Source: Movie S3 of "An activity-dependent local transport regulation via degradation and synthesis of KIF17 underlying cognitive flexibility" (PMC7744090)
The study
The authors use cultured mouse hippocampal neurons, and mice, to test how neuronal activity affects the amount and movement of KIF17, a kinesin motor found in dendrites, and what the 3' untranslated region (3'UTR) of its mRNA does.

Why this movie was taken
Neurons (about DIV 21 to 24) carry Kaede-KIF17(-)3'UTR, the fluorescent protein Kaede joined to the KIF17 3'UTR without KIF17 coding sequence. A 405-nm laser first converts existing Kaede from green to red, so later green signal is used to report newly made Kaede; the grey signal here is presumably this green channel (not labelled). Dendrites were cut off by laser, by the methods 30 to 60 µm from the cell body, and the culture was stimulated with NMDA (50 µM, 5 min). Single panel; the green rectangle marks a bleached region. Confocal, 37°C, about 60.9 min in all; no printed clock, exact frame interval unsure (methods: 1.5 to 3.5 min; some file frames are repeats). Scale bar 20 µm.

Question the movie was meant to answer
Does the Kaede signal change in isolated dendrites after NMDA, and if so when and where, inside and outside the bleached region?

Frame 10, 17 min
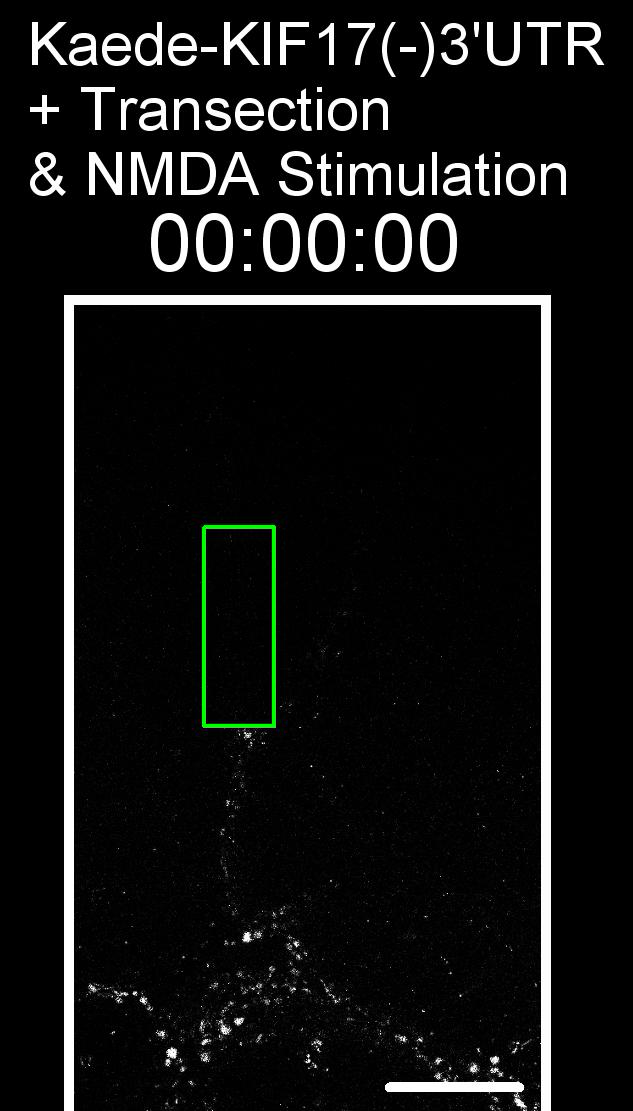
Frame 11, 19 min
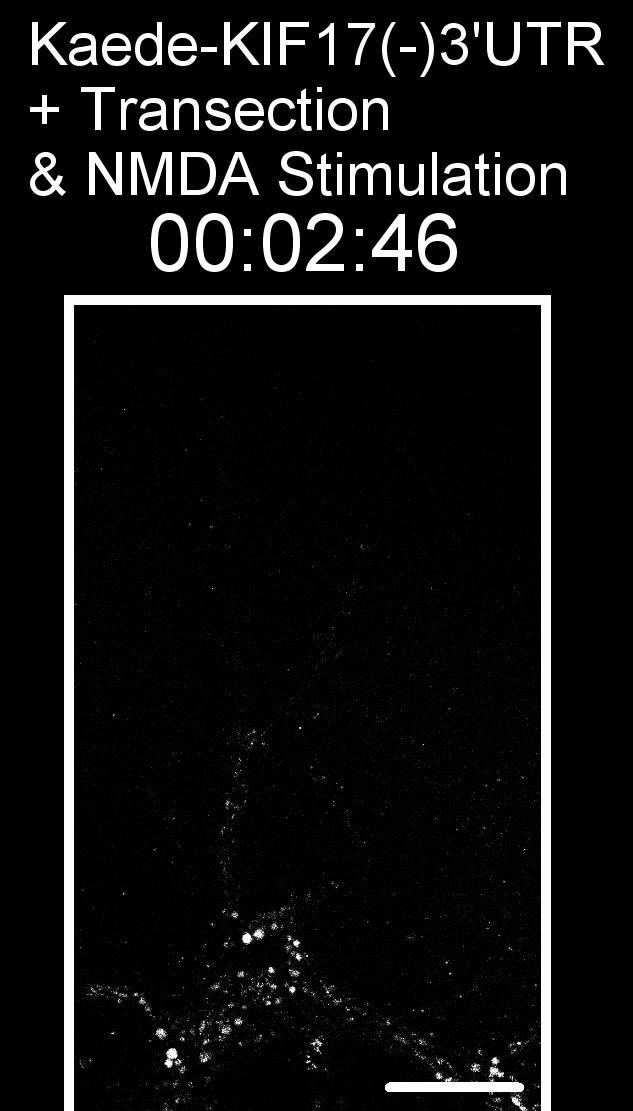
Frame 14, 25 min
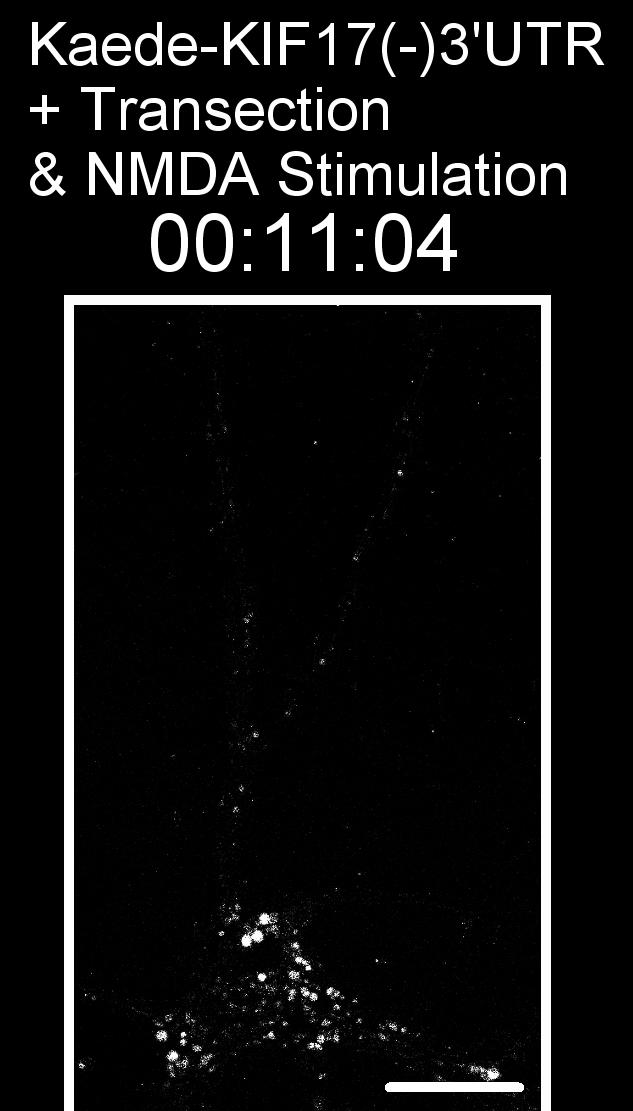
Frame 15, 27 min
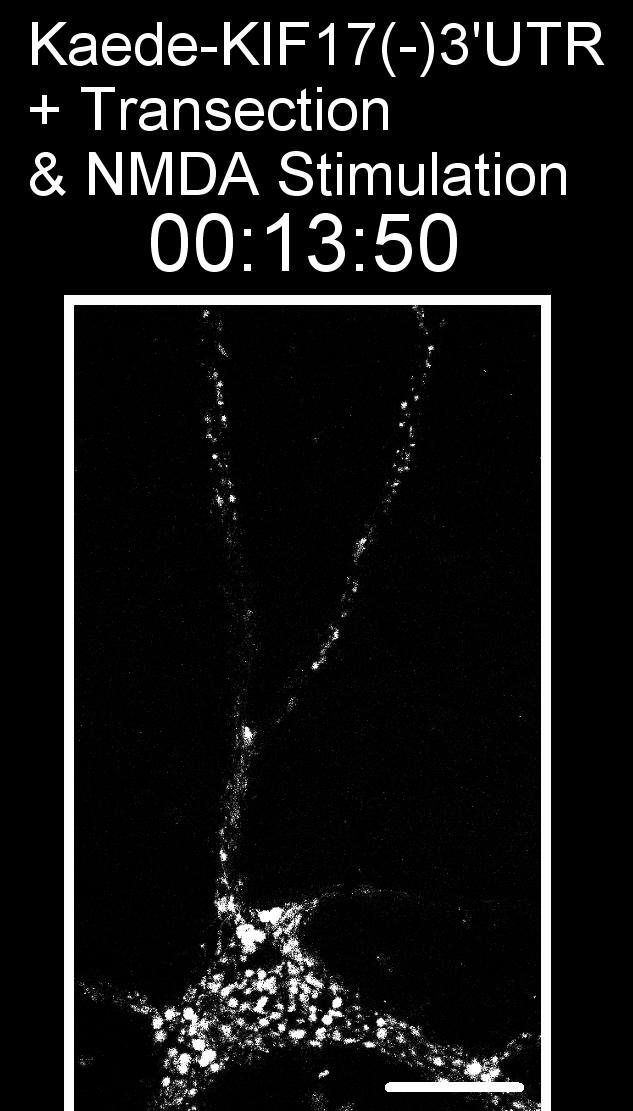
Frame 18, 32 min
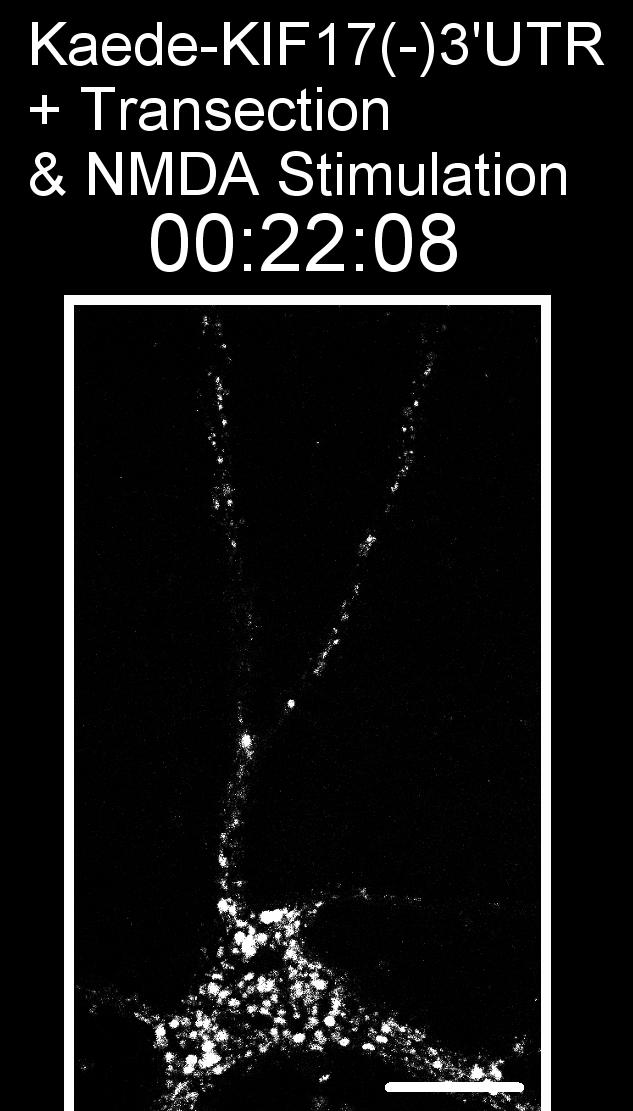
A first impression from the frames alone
Puncta brighten together in one interval, faster than ordinary reporter synthesis: possible unquenching of Kaede in acidic organelles. Seen: between 11:04 and 13:50 the soma, stem and distal arms brighten about 4- to 7-fold almost at once. The gain is mainly in puncta and is followed by a plateau, then a partial decline. The bleached stretch, which lacks puncta, gains only about 1.5-fold. Known: translation and chromophore maturation should raise signal gradually, green Kaede dims at acidic pH, and coral fluorescent proteins can persist in lysosomes. Inference: if the puncta are lysosomes holding older, unconverted green Kaede, a transient rise in lysosomal pH or membrane leak after NMDA calcium entry could light them together. Later re-acidification would give the decline, and the bleached stretch would have nothing to light. The notes considered synthesis, focus and older Kaede, but not pH. A focus shift in the same step remains a strong competitor. Anisomycin darkness in the companion movie argues against pH alone, unless those cells began with less stored Kaede.

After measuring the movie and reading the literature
Sudden reporter brightening coincides with a likely refocus
In one filmed nerve cell, fluorescent dots seem to light up all at once between two frames, but the view of the cell also changes at that step, so the suddenness probably owes much to focus on top of a real rise that a protein-synthesis blocker largely prevents in other cells.

Limits first: refocusing could not be tested directly, because no z-record or red channel of this cell was released, and only 1 of 1 transected cell is available.

The neuron carries Kaede under the KIF17 3'UTR; green signal after photoconversion is meant to report new protein. The first reader saw most of the gain arrive in one 2.8-minute interval and asked whether older Kaede in acidic organelles was being unquenched.

The jump exists. From frame 14 to 15 net signal rises 8.4-fold in the distal left arm, 4.8-fold in the right arm, 5.0-fold in the stem and 3.6-fold in the soma, against 1.7-fold in the bleached stretch.

The image also changes at that step. The soma pattern correlates at only 0.59 between the two frames and the stem narrows from 39 to 21 px; 49% of puncta persist, against 64-80% in quieter intervals, and the background returns to its earlier level. The later decline, which the hypothesis explained by re-acidification, falls around another such change at frames 19-22. A shift of focus is the likeliest reason, and it is inferred.

Several measurements limit this. Two other discontinuities altered intensity much less. Matched puncta at the jump nearly all brighten. Texture contrast rises in the distal arm but falls in stem and soma. Real brightening can also lower pattern correlation. So some true gain is needed, and I cannot say how the size divides.

Across four other movies, 5 of 5 unblocked NMDA panels rise, 3 of 5 with a dominant step; only one of those three shows a correlation dip, although the lactacystin and S6 control dendrites look blurred before and sharp after. Anisomycin and PAIP2A-knockdown panels change little; calpeptin rises late.

The paper shows this cell's jump and decline in Fig. 4F, while its six-cell average climbs over about 20 minutes. NMDA changed neither plain Kaede nor the red form of this construct, nor Kaede with a control UTR. These controls weigh against pH but are imperfect: plain Kaede is mostly diffuse, the red form is dim. The bleached stretch does not discriminate, since bleaching plus poor diffusion predicts it too.

I conclude that the observation is right and the pH reading is not supported. Most likely (0.65) a change of focus contributes substantially to the suddenness of a real rise; a genuine fast burst is the main rival (0.18). Kinetics should not be read from this single cell. The red channel of the same recording would help: red brightening at frame 15 would favour focus.

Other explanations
1. True fast synthesis or maturation burst, with little focus contribution (about 0.18). FOR: 3 of 5 unblocked panels have one dominant step, two of them without a correlation dip; matched puncta brighten; anisomycin suppresses. AGAINST: coincident discontinuity here; S2 gradual; Fig. 4I time constants mostly 20-45 min.
2. Unquenching of old green Kaede in acidic organelles (about 0.06 as main cause). FOR: large round soma puncta, abruptness, puncta-poor bleached stretch. AGAINST: NMDA changed neither plain Kaede in green or red (fig. S6B-D) nor the red form of this construct (fig. S6G-I), nor Kaede-control UTR (fig. S7G-I); anisomycin, calpeptin and PAIP2A knockdown suppress. Weak points of these controls: plain Kaede looks mostly diffuse, the red form is dim, starting puncta were not matched. UNTESTED: no lysosome marker or pH probe.
3. Redistribution into puncta by organelle fragmentation or aggregation (about 0.06). FOR: S6 control smooth at frame 20, beaded at 21-22; NMDA fragments neuronal ER within 10 min (PMC2668765). AGAINST: in S3 total signal rises; the reporter is not ER targeted.
4. Laser, gain or display change (about 0.05). Background is 2.7x up at 14-15, but it is no higher at 15 than at 12 (1.81 vs 1.99) while net signal is 3.8- to 16.7-fold higher.

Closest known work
PMC7744090 (source; opened by keyword, figures and supplement viewed) is the nearest: same cell, same rise and puncta, same bleached-region contrast; it reads them as local synthesis. What is left beyond it is only a technical note that the step in this movie coincides with an image discontinuity.
PMC4556669 (opened by keyword): Kaede with the beta-actin 3'UTR reports local translation in zebrafish growth cones, normalised to the axon; same reporter logic, no NMDA or pH.
PMC2668765 (opened by keyword): NMDA fragments hippocampal ER within 10 min, reversibly; similar timing but structural, with a second colour to control for focal drift.
PMC6195611 (opened by keyword): a Kaede-like protein that aggregates; the passages returned gave no Kaede pH data.
Search hits only, not opened: PMC5520945 (calpain-mediated lysosomal dysfunction), PMC3888932 (endosomal pH). Searches found no paper on NMDA unquenching of lysosomal Kaede; a limited search.

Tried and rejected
First regional boxes were misplaced; their means are discarded for a check and only the y shifts are used. A pure gain change was rejected (frame 12 and 15 backgrounds are alike). The rod was rejected as a constant reference because its brightness varies across frames. Widths for the bleached stretch, and for the distal arm before frame 13, were not used (noise or other signal). The fine-texture test did not give a uniform sharpening and is reported as evidence against. The other-movie masks (brightest decile of late frames) are biased upward by noise in dim panels, so their absolute levels are not interpreted. Repeats occur only at the title and end holds.

